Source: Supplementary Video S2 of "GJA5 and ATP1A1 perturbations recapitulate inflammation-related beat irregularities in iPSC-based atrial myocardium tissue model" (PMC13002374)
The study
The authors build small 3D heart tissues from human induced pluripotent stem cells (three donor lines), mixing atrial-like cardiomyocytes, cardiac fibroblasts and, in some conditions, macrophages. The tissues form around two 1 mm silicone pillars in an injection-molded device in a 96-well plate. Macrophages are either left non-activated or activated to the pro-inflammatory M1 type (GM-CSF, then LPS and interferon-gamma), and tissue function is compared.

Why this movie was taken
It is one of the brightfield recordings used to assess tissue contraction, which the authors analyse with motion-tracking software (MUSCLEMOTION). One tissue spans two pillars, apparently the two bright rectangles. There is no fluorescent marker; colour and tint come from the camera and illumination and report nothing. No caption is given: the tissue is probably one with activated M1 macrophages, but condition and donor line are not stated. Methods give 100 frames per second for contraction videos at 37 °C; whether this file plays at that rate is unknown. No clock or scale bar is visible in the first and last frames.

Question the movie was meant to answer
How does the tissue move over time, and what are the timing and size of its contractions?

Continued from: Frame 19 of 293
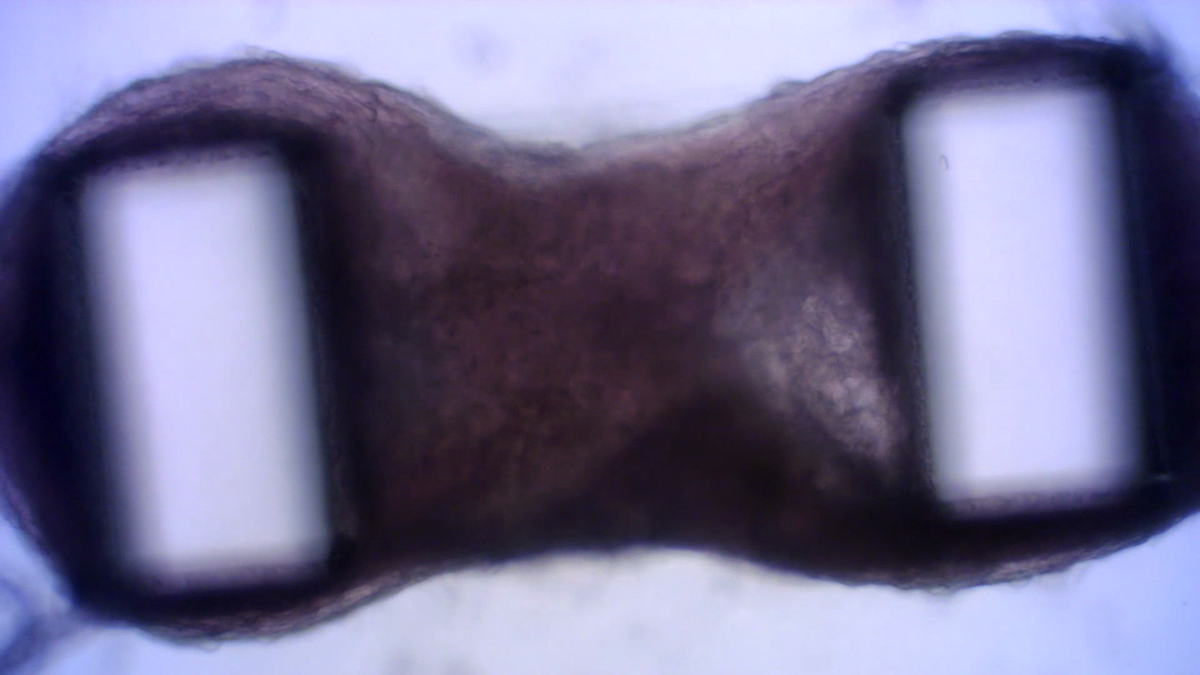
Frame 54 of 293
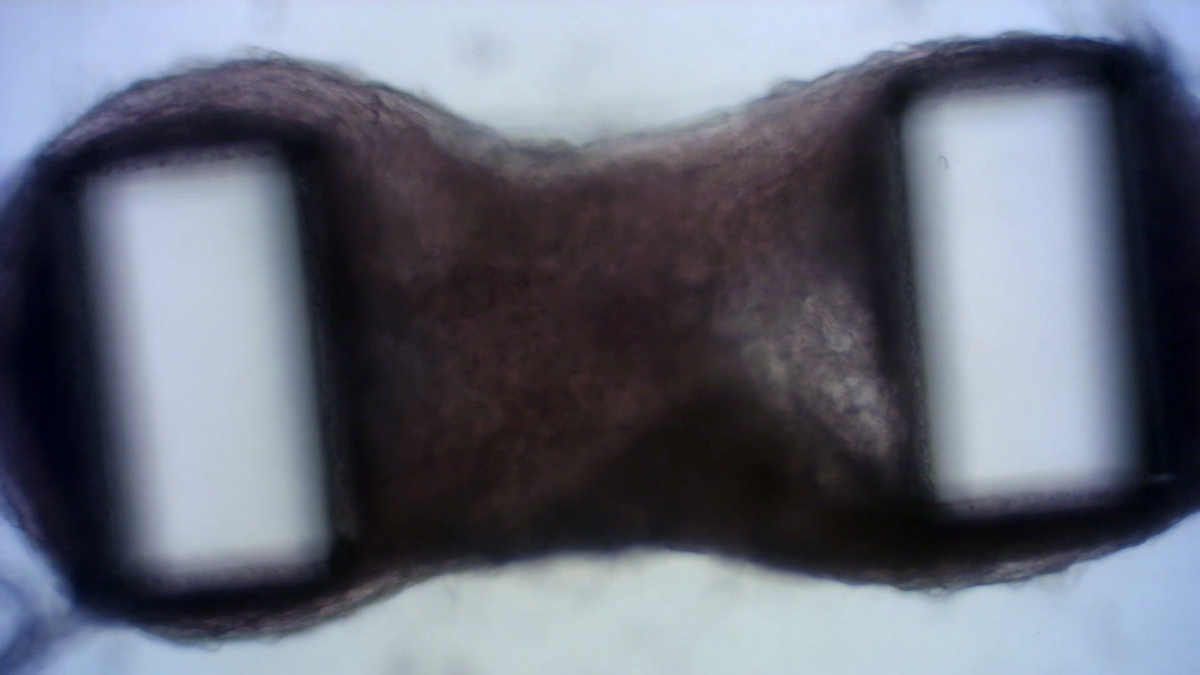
The tissue beats five times in this interval, with peaks near frames 22, 30, 38, 46 and 54, and frame 54 itself catches it contracted. Compared with frame 19 the pillars are slightly closer, the waist is wider and the thin patch is displaced. The steps between peaks are all close to eight frames and no beat is missed, so activation is regular and reaches the whole band each time.

The two pillars always move in opposite directions, toward each other as the waist bulges. A shaking stage would carry them the same way and changing light would not move them, so this is contraction. The slow drift in tint is the camera. A regular rhythm of this kind could come from a dominant pacemaker focus, from electrical pacing or from a stable re-entrant circuit; movement alone cannot separate these, and no electrode or stimulus mark is visible.

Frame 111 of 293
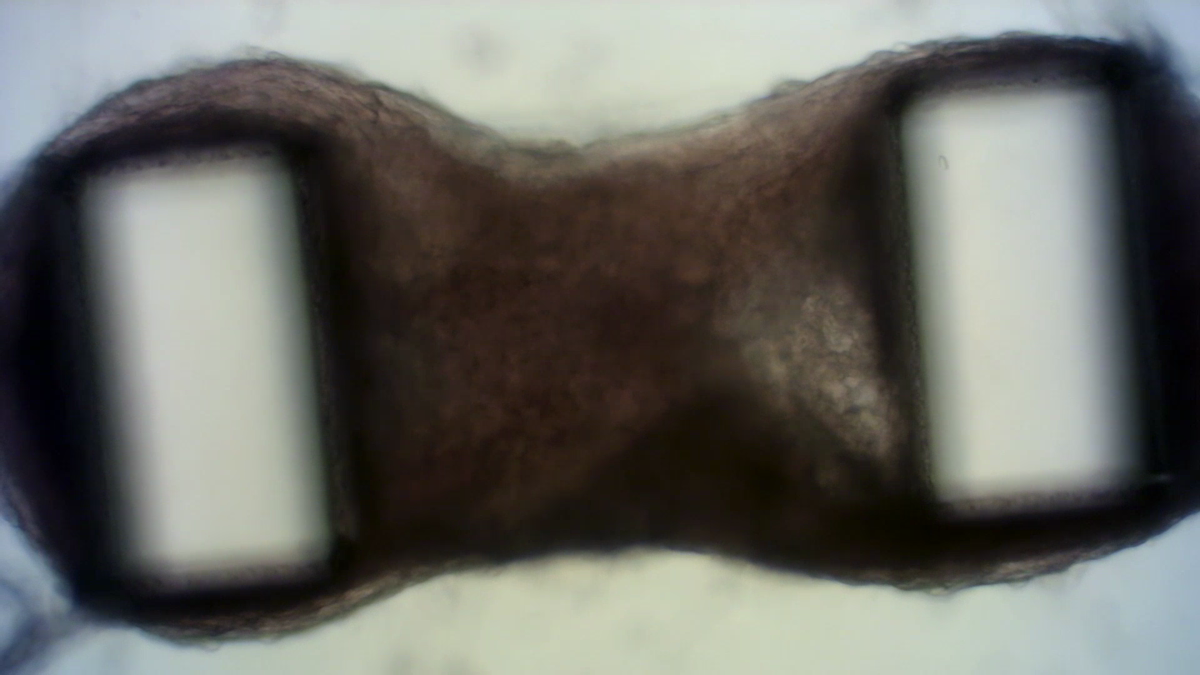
The tissue keeps a steady rhythm, with seven more beats between frames 54 and 111, spaced about eight frames apart. Frame 111 falls just after a peak, so the band is still mostly shortened: the pillars are close together and the waist is wide, as at frame 54. The eight steps before it span a full relaxation and contraction, and the repeating eight-frame change is the beat itself. Overall brightness is now nearly constant, so flicker does not explain it.

Each beat closes the gap between the pillars by about 0.6 per cent and widens the waist by about 0.9 per cent, then reverses. This small, repeatable shortening suggests that similar numbers of cardiomyocytes are recruited each time and that calcium release and removal keep pace with the rate. At 100 frames per second the rhythm would be above 12 per second, implausible for human iPSC-derived atrial tissue, so the real rate is probably a few per second or less at a lower frame rate. No macrophage effect can be read from this.

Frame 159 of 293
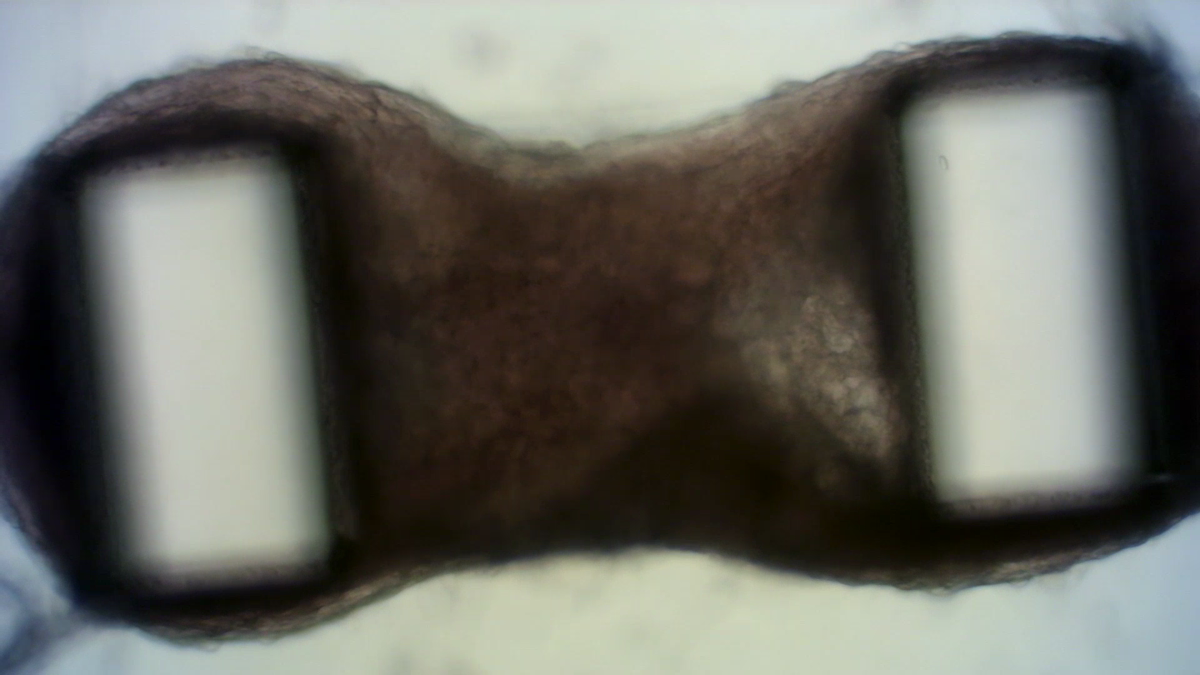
The tissue goes through six more beats between frames 111 and 159 without a pause, a skipped beat or an extra one. Frame 111 caught it shortened; frame 159 catches it about halfway through relaxation, with pillar spacing and waist width between their extremes. The wrapped pillar's edge is indeed drawn inward and released in each cycle.

The interval between beats is just under eight frames, slightly shorter than earlier, by about two per cent. This could be a small real quickening of the rhythm or a small change in the camera's frame timing, so it should not be given a cause. The even size and spacing of the beats argue against alternans, ectopic beats or intermittent conduction block during this stretch. Reliable one-to-one activation implies that enough gap-junction coupling survives to carry excitation across the dense midbody and to both ends, whatever non-myocytes are present.

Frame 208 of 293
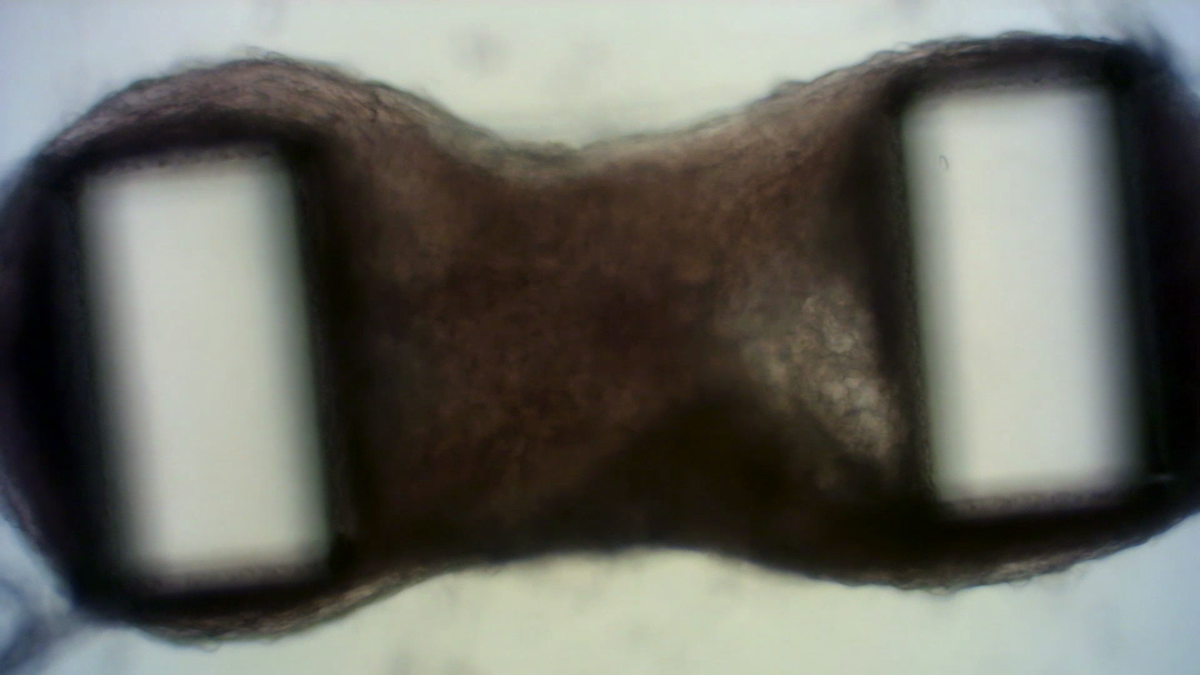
The tissue continues at the same pace, with six beats between frames 159 and 208. It is now fully relaxed at frame 208, with the pillars at their widest and the waist at its narrowest, whereas frame 159 was midway through relaxation. In the eight steps before frame 208 it passes through one complete contraction.

The band returns to the same resting spacing after each beat, to within a small fraction of one beat's movement. Because the beats in between are visible, this now means something: relaxation runs to the same end point each time, so there is no progressive contracture and no sign that calcium removal is falling behind. It does not exclude a constant level of active tension at rest, which would leave the resting length steady. Resting tension is probably carried mainly by matrix and fibroblasts, with the cardiomyocytes adding a brief pull on top.

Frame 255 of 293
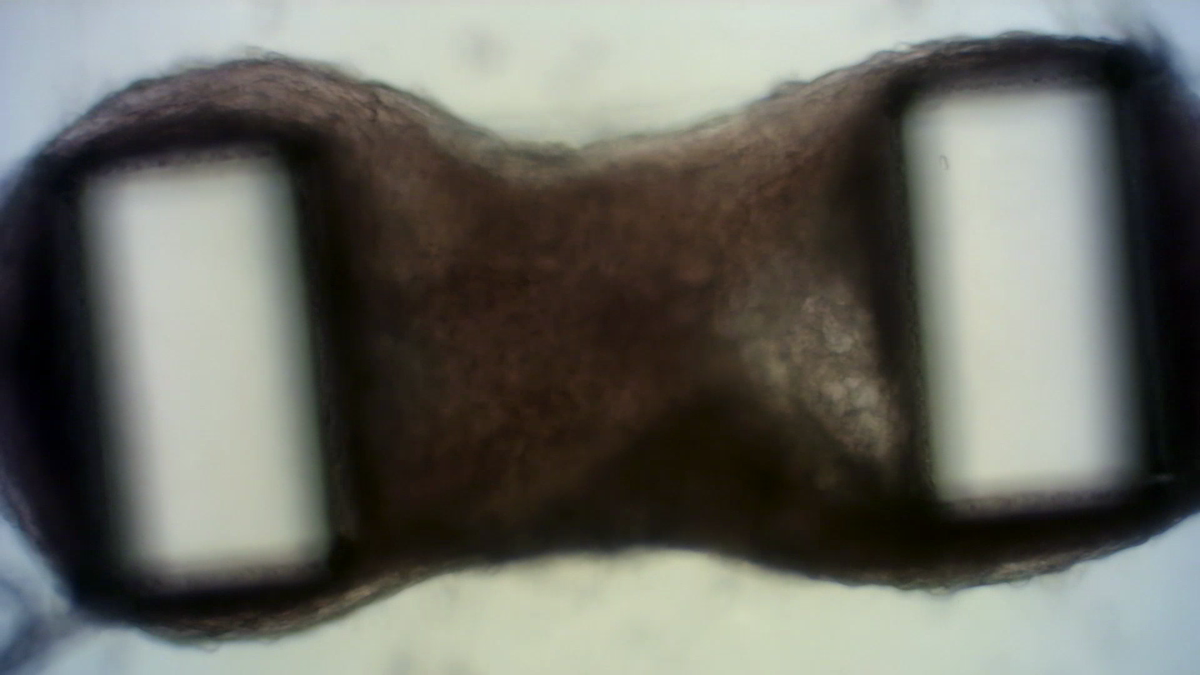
The tissue beats six more times between frames 208 and 255, and both end frames happen to fall in its short rest. They look alike because they are close to a whole number of cycles apart, and not because the cardiomyocytes were quiet: in between, the pillars repeatedly close and part and the waist bulges and sinks.

The size of the movement is unchanged from the earlier beats. The waist does not widen evenly. Its fringed margin moves outward strongly near the narrowest point, while the opposite margin near the midline moves far less. The thin patch is carried toward the fringed side with each beat. The active tissue is therefore probably not distributed evenly across the band, or one side is stiffer, as the dense opaque wedge on the less mobile side might be. Uneven fibre direction or movement out of the focal plane could also contribute. Sustained, even beating makes weak coupling or failing excitation unlikely here, but without a comparison tissue no cytokine effect can be inferred.

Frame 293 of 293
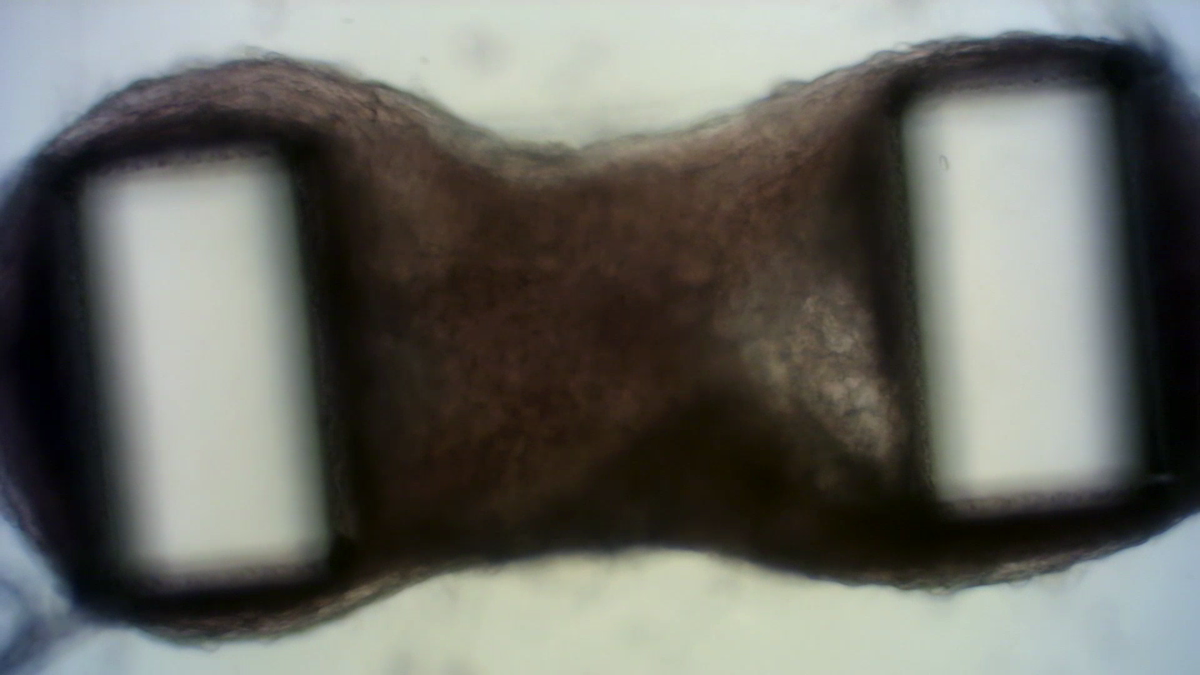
The tissue ends the recording still beating. Five more contractions fall between frames 255 and 293, the last peaking near frame 289, and the final frame catches the band relaxed again with its pillars apart and its waist narrow. The cell clusters in the thin patch shift with every beat, and the patch as a whole transmits slightly less light at peak shortening, which may mean that it thickens or that denser tissue moves over it.

In all, 37 beats are visible, evenly spaced at close to eight frames, with similar shortening throughout. The cardiomyocytes therefore sustain a regular, coupled rhythm, with full mechanical recovery between beats. The size of each beat can be given only as a fraction of the tissue, and the rate only per frame, because the true frame rate of the file is unknown and the methods' value gives an implausible rhythm. Macrophage effects cannot be judged without a known condition and a comparison tissue.

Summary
This engineered heart tissue is a compacted band of atrial-like cardiomyocytes and fibroblasts, possibly with M1 macrophages, held under tension between two pillars. It beats regularly throughout the recording. In such tissues, action potentials trigger calcium release and sarcomere shortening, calcium removal allows relaxation, and matrix and pillars restore length.

The tissue is at rest in frames 1 to 3, contracts from about frame 4 and reaches its first peak near frame 6. It relaxes by frame 9 and contracts again at frame 14. In all, 37 beats occur, about 7.9 frames apart, with no skipped or extra beat. In each beat the two pillars are drawn toward each other and the waist bulges, then both reverse, at the same time to within about a frame. The movement is small, so it is easily overlooked by eye. Early changes in tint and exposure are the camera's, but the regular eight-frame striping in the kymograph is the beat: its line lies on the pillar's outer edge, which darkens as the pillar is pulled inward, while cell-free areas barely change.

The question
The gap between the pillars closes by about 0.6 per cent in each beat and the waist widens by about 0.9 per cent. Shortening from rest to peak takes about 2.5 frames, relaxation 3 to 4 frames and rest 2 to 3 frames. The beat interval is steady (standard deviation about 0.2 frame, near the limit of what can be timed), with no clear alternation between strong and weak beats. It shortens by about two per cent part way through, which may be the camera's timing. Resting length is constant, so there is no progressive contracture, although constant active tension at rest cannot be excluded.

The rate in real time is not known. At the methods' 100 frames per second it would be nearly 13 per second, which is implausible; atrial-like engineered tissues have been reported beating at about 2 to 3 per second, with a time to peak of about 80 ms when paced at 3 Hz (PMC6294072). At 25 to 30 frames per second, a guess, this tissue would beat about 3 to 4 times per second. Condition and donor are not stated, so no macrophage effect can be inferred.

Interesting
1. The waist bulges unevenly. Near the narrowest point its fringed margin moves several times further than the opposite margin, which borders the opaque wedge, and the thin patch is carried toward the fringed side. The unevenness is clear; a stiffer or less contractile wedge is a guess. Strain mapping during pacing, followed by sectioning and staining for sarcomeres and collagen, would test it.

2. The beat fills much of the cycle. Movement stays above half its peak for about 46 per cent of each cycle, against about one third in the paper's other movie, where a tissue rests for longer between beats and its pillars are pulled together about twice as far. A faster rhythm relative to twitch length, and therefore less time for calcium reloading, is one explanation; different tissues, pillars or pacing are others. Recording both at several pacing rates with calcium imaging would distinguish them.

3. Texture in the dense midbody reaches its extreme position about one to two and a half frames after the pillars do. This could be delayed shortening of one region or slow elastic recoil, but out-of-plane movement of thick tissue is at least as likely, so confidence is low. Voltage mapping with motion tracking at a known, high frame rate would tell.

